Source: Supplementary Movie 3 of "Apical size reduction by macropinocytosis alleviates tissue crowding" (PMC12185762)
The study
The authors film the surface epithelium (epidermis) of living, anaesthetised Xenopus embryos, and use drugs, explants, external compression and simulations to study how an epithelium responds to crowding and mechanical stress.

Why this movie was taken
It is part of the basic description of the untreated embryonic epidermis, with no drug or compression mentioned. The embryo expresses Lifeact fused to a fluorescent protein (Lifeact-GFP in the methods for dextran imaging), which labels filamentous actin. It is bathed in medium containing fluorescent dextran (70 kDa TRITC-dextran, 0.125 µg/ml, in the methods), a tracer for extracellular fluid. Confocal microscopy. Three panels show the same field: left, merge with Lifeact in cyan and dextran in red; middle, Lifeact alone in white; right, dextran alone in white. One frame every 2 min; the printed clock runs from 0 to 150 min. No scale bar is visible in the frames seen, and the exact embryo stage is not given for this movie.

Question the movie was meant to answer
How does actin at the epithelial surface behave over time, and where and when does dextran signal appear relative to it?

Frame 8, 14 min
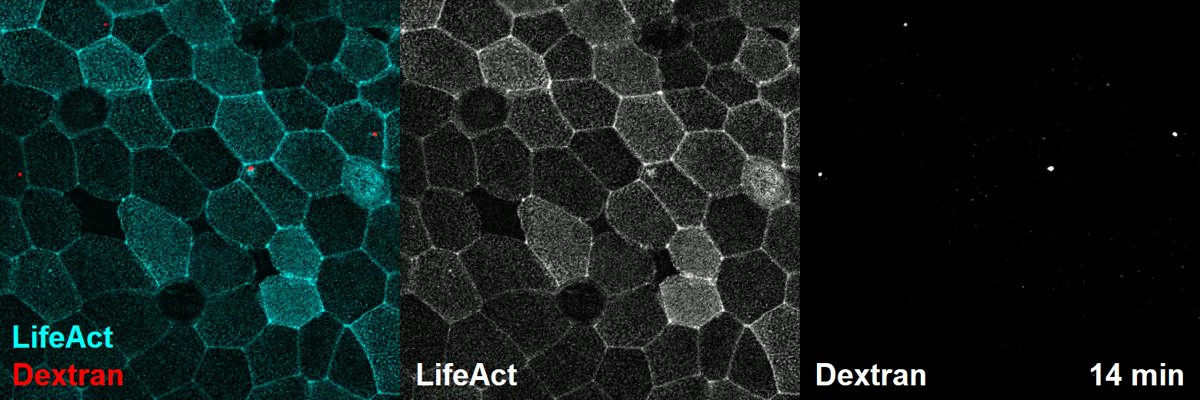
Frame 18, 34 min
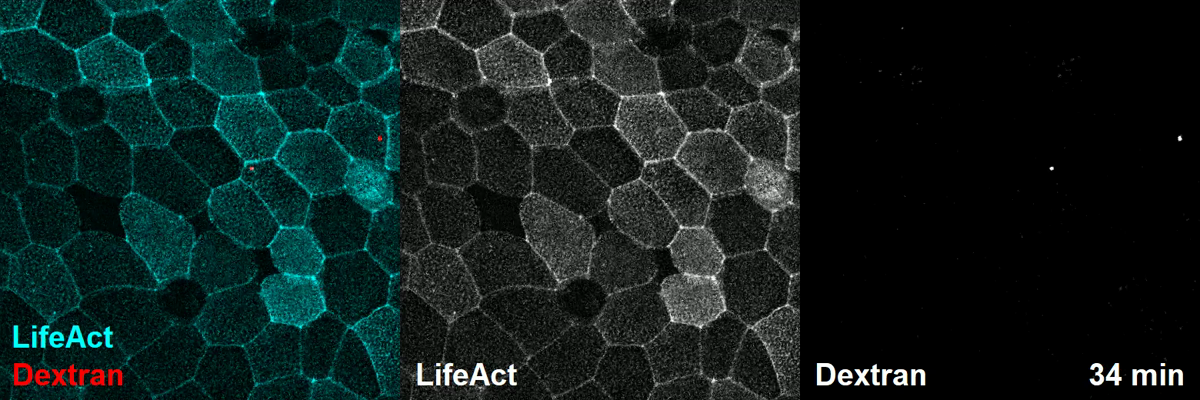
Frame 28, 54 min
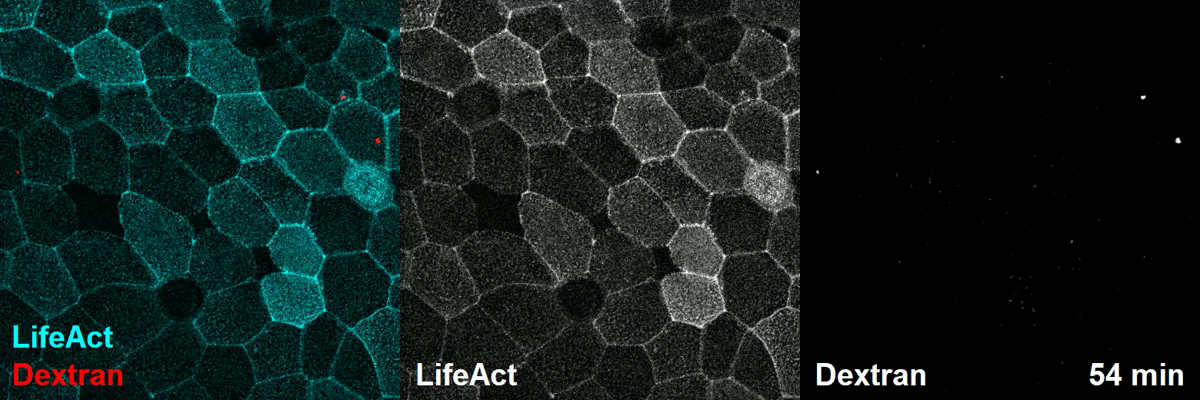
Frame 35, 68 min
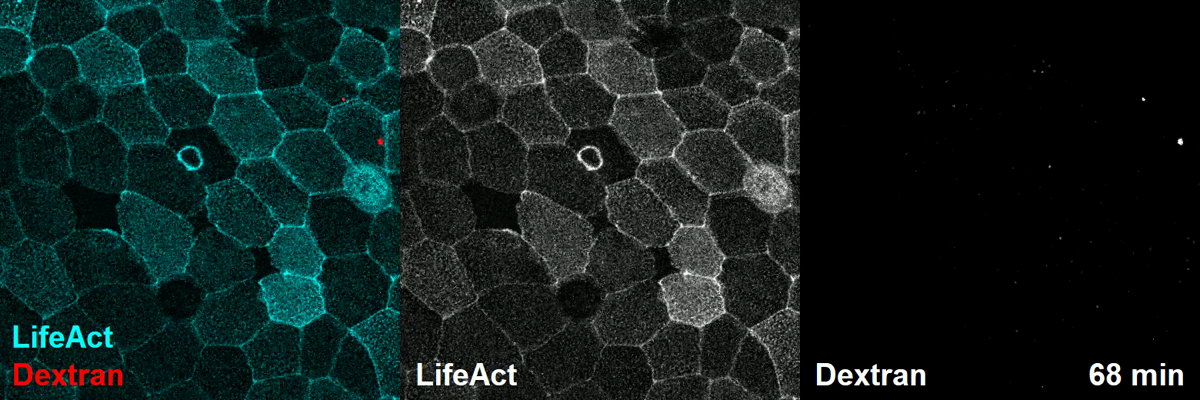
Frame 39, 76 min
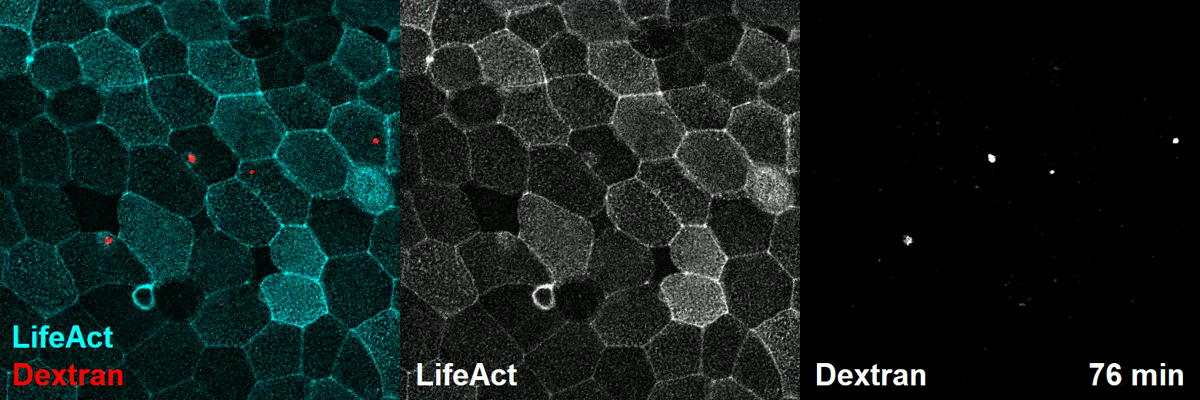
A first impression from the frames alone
Rings form in cells with sparse apical Lifeact, often pressed against a brighter neighbour, while the brightest cells form none. Seen: the well-outlined ring-forming cells are dim or moderately dim, and the brightest cells complete no ring in 150 min. Several rings sit on the border with a bright cell. The fourth, fifth and sixth lie around the tapered bright cell, the first, seventh and tenth lie at corners of the six-sided cell, and the eighth lies under another bright cell. Inference: a sparse apical cortex may be easier to deform into a cup, and a stiffer or more contractile neighbour may concentrate stress at the shared border. Against this, Lifeact brightness may only report mosaic expression, and high Lifeact may itself suppress cup formation. Either reading matters, because the second would mean that event rates depend on the reporter.

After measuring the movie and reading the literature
Brightest actin-labelled cells skipped rings in one movie
In one 150-minute movie of frog embryo skin, none of the 9 brightest actin-labelled cells formed an actin ring, but the rings showed no preference for bright neighbours, and in a squeezed embryo from the same paper most cells of similar brightness did form rings, so the pattern is probably chance.

The deciding test is missing: no second uncompressed movie has enough equally bright cells, and Movie 3 carries no marker that separates reporter dose from actin density.

The rings are macropinocytic cups, circular actin ruffles that close and leave a dextran-filled vesicle. The first reader thought that they prefer cells with weak Lifeact and press against bright neighbours.

I counted thirteen events, twelve in cells wholly in view, and measured medial Lifeact in every segmented cell. None of the 9 brightest of 35 comparable cells formed a cup in 150 minutes, against 12 of the other 26. The chance is about 0.01 to 0.03 under three nulls, but the cutoff was chosen after seeing the data, and the full comparison of hosts and non-hosts is not significant (p=0.068). Hosts are not all dim; 4 of 12 lie above the median rank. I found no dextran uptake that would reveal missed cups in the nine.

The neighbour claim fails. Ring sites have no brighter neighbours than random positions at the same depth in the same host (p=0.34 and 0.40, 12 events). The paper itself reports that cups lie mostly at junctions.

Movie 9, a compressed embryo with E-cadherin outlines, argues against a general rule: 48 of 56 cells above 1.4 times the median brightness host events, and image strips show several bright cells forming large cups inside their own borders. A threshold scaled to each cell's baseline gives 49 of 56. But compression makes most cells respond, and of the three cells as bright as Movie 3's brightest only one hosts. Three of the four brightest are smooth, rounded and ringless; they may be multiciliated cells, which the paper says never do this, an inference from shape.

Movie 1 is uncompressed. Its hosts lean bright (mean percentile 65 of 12, p=0.033), but only 3 of 419 cells exceed 1.4 times the median and none of these hosts. It speaks against a steady preference for dim cells, not against suppression at very high levels.

I conclude that the pattern is most likely small-sample coincidence among cells with uneven reporter dose (about 65%); injection as mRNA at the two- or four-cell stage makes uneven dose plausible but does not prove it. Which cells ring is seen; cause is untested. Suppression by strong Lifeact keeps about 15%, since dose effects are documented in cultured cells (PMC6397297). The deciding experiment is dextran uptake in Lifeact-negative, intermediate and bright goblet cells of uncompressed embryos, normalised with a membrane marker.

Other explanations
1. High Lifeact lowers the rate of spontaneous rings, about 15%. For: 0 of 9 in Movie 3; 0 of 3 in Movie 1; 1 of 3 above 2.1 times the median in Movie 9; dose effects of Lifeact in cultured cells (PMC6397297). Against: 48 of 56 bright cells ring in Movie 9; Movie 1 hosts lean bright.
2. Cell type, about 10%: some of the brightest cells are multiciliated, which the paper says never ring. For: in Movie 9 three of the four brightest cells are smooth, rounded and ringless; bright multiciliated-like cells appear in phalloidin images (Fig. 2a) and marked ones in Movie 1. Against: I had already excluded the obvious bright round cell in Movie 3, and the 9 look polygonal and goblet-like. By appearance only.
3. Sparse apical cortex deforms more easily, about 6%. For: the same 0 of 9. Against: the same counterexamples. Junction-to-medial ratio falls with brightness (rho -0.45), so brightness is not a pure scaling and actin density is not excluded.
4. Stiff bright neighbour, about 4%. For: several rings touch bright cells. Against: p=0.34 and 0.40. Not tested in Movie 9.

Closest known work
PMC12185762 (source, opened): same rings and tissue; junctional location and more rings beside stiff multiciliated cells. Differs: nothing on Lifeact level among goblet cells.
PMC6397297 (opened): Lifeact-TagGFP2 alters actin and cell mechanics with dose in single cultured stem cells. Same: reporter level can change behaviour. Differs: other cells; macropinocytosis not in the passages I read.
Search only: PMC8576398, PMC11599240, PMC4769141 (Lifeact overexpression); PMC9012786 (Piezo1 activation inhibits macropinocytosis).
Left as new: only the unrepeated count of 0 of 9 in one movie.

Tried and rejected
Bright-neighbour bias at ring sites: no excess over random positions (12 events). Hidden uptake in the 9 bright cells: none found. Event 6 wrongly assigned to the dim cell: it forms on the dim side. Cell area as confounder: rho 0.14, p=0.44 in Movie 3; 0.09 in Movie 9. Early events in Movie 9 favouring dim cells: 17 hosts, p=0.38. Apparent silence of dim cells in Movie 9: largely a fixed-threshold effect. Earlier claim that Movie 1 tests the bright range: withdrawn after a check.

